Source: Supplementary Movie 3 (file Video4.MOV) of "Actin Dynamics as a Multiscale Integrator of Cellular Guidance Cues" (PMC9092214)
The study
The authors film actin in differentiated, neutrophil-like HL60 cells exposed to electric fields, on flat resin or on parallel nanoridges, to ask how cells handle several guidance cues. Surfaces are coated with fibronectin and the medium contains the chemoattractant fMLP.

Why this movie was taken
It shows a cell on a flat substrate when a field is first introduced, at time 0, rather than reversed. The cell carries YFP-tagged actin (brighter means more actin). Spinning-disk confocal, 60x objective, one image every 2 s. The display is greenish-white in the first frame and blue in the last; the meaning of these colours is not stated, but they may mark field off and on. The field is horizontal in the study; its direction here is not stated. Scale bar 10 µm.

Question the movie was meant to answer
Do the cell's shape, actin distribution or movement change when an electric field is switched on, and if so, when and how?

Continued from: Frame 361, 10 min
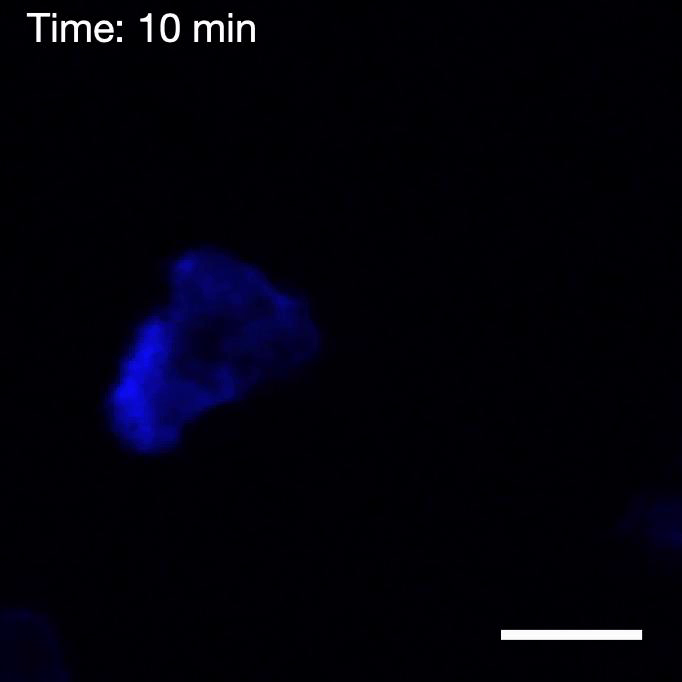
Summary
The HL60 cell crawls by letting actin assembly sites compete until one becomes a front, while the rear is drawn in, probably by myosin II. From -2 to 0 min the cell was round and stayed in place, and its small ruffles and points formed and withdrew. About 45 s after the nominal switch, a dim lobe formed opposite the earlier ruffles. It withdrew, but by 3 min the same sector grew a straight blade, which at 4 min opened into a broad actin-rich sheet as the body's actin signal fell by about half. By 5 min the rear followed, and the cell migrated. From 6 to 9 min the front widened, and actin moved repeatedly between its flanks and middle. By 10 min the flank nearer the lower neighbour had won. Overall, the leading edge gained about 12 µm and the rear 6 to 7 µm, so the cell both moved and lengthened. Front-rear polarity outlasted the individual protrusions. In migrating HL-60 cells Rac marks the front and Rho the back, and each programme can activate the other across the cell (PMC13279283), which would hold such an axis.

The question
Yes for change, not proven for cause. Shape, actin distribution and movement all change after time 0: the cell is round at -2 min, lobed at 2 min, has a wide actin-rich front and dim rear at 6 min, and has moved with a renewed front by 10 min. The first lobe took about 45 s, a lasting front over 3 min, and migration about 5 min. Net movement, about 10 µm at the cell's centre, runs close to the study's field axis. The paper's other movies help with direction. In all three, the cells move toward the same side as this cell before the field is reversed, and the opposite way afterwards. On ridges perpendicular to the field, one makes opposing actin within about 25 s of reversal, and it dominates by about 80 s; on a flat surface the front swings round over about 3 min. This cell's display shading also converges on that used before reversal, so it was probably given that same field direction and turned with it. That remains an inference. HL60-like cells migrate toward the cathode in other work (PMC8379007), and Dictyostelium needs 5 to 10 min to set direction and polarity in a field (PMC8942472), so a delay of minutes is reasonable. Against a firm claim, the baseline is only two minutes, there is no field-free control, fMLP is present, and neighbours moved before the switch without shared alignment.

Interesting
First, the winning sector bore a small point before the switch, then a lobe, then regrew after collapse. The cell may keep a local memory, such as lingering Rac activity or adhesion, that a field merely amplifies. Confidence is moderate for reuse and low for cause. A Rac biosensor filmed with and without a field would test it.

Second, dim lobes often appeared before actin filled their base or interior, as at 2, 7 and 8 min. Pressure may open a protrusion that branched actin then takes over; in HL-60 cells, activating Rho on one side induces blebs rich in active Rac on the other (PMC13279283). Yet the first lobe took about 45 s to grow 2.5 µm, so a thin veil fits too. Confidence is low to moderate. Membrane-marker imaging in three dimensions, with myosin II or Arp2/3 inhibition, could separate these.

Third, the rear kept advancing, though unevenly, while front lobes competed from 7 to 9 min, then stalled as one flank won. Rear contraction may hold the axis while the front explores. In HL-60 cells, Rac at the leading edge undergoes local negative feedback, which is thought to keep fronts from locking and let cells turn (PMC10553818); that could explain why each winning flank faded. Confidence is moderate for the pattern and low for the mechanism. Rac and myosin II imaging with local optogenetic RhoA activation across many cells would test it.

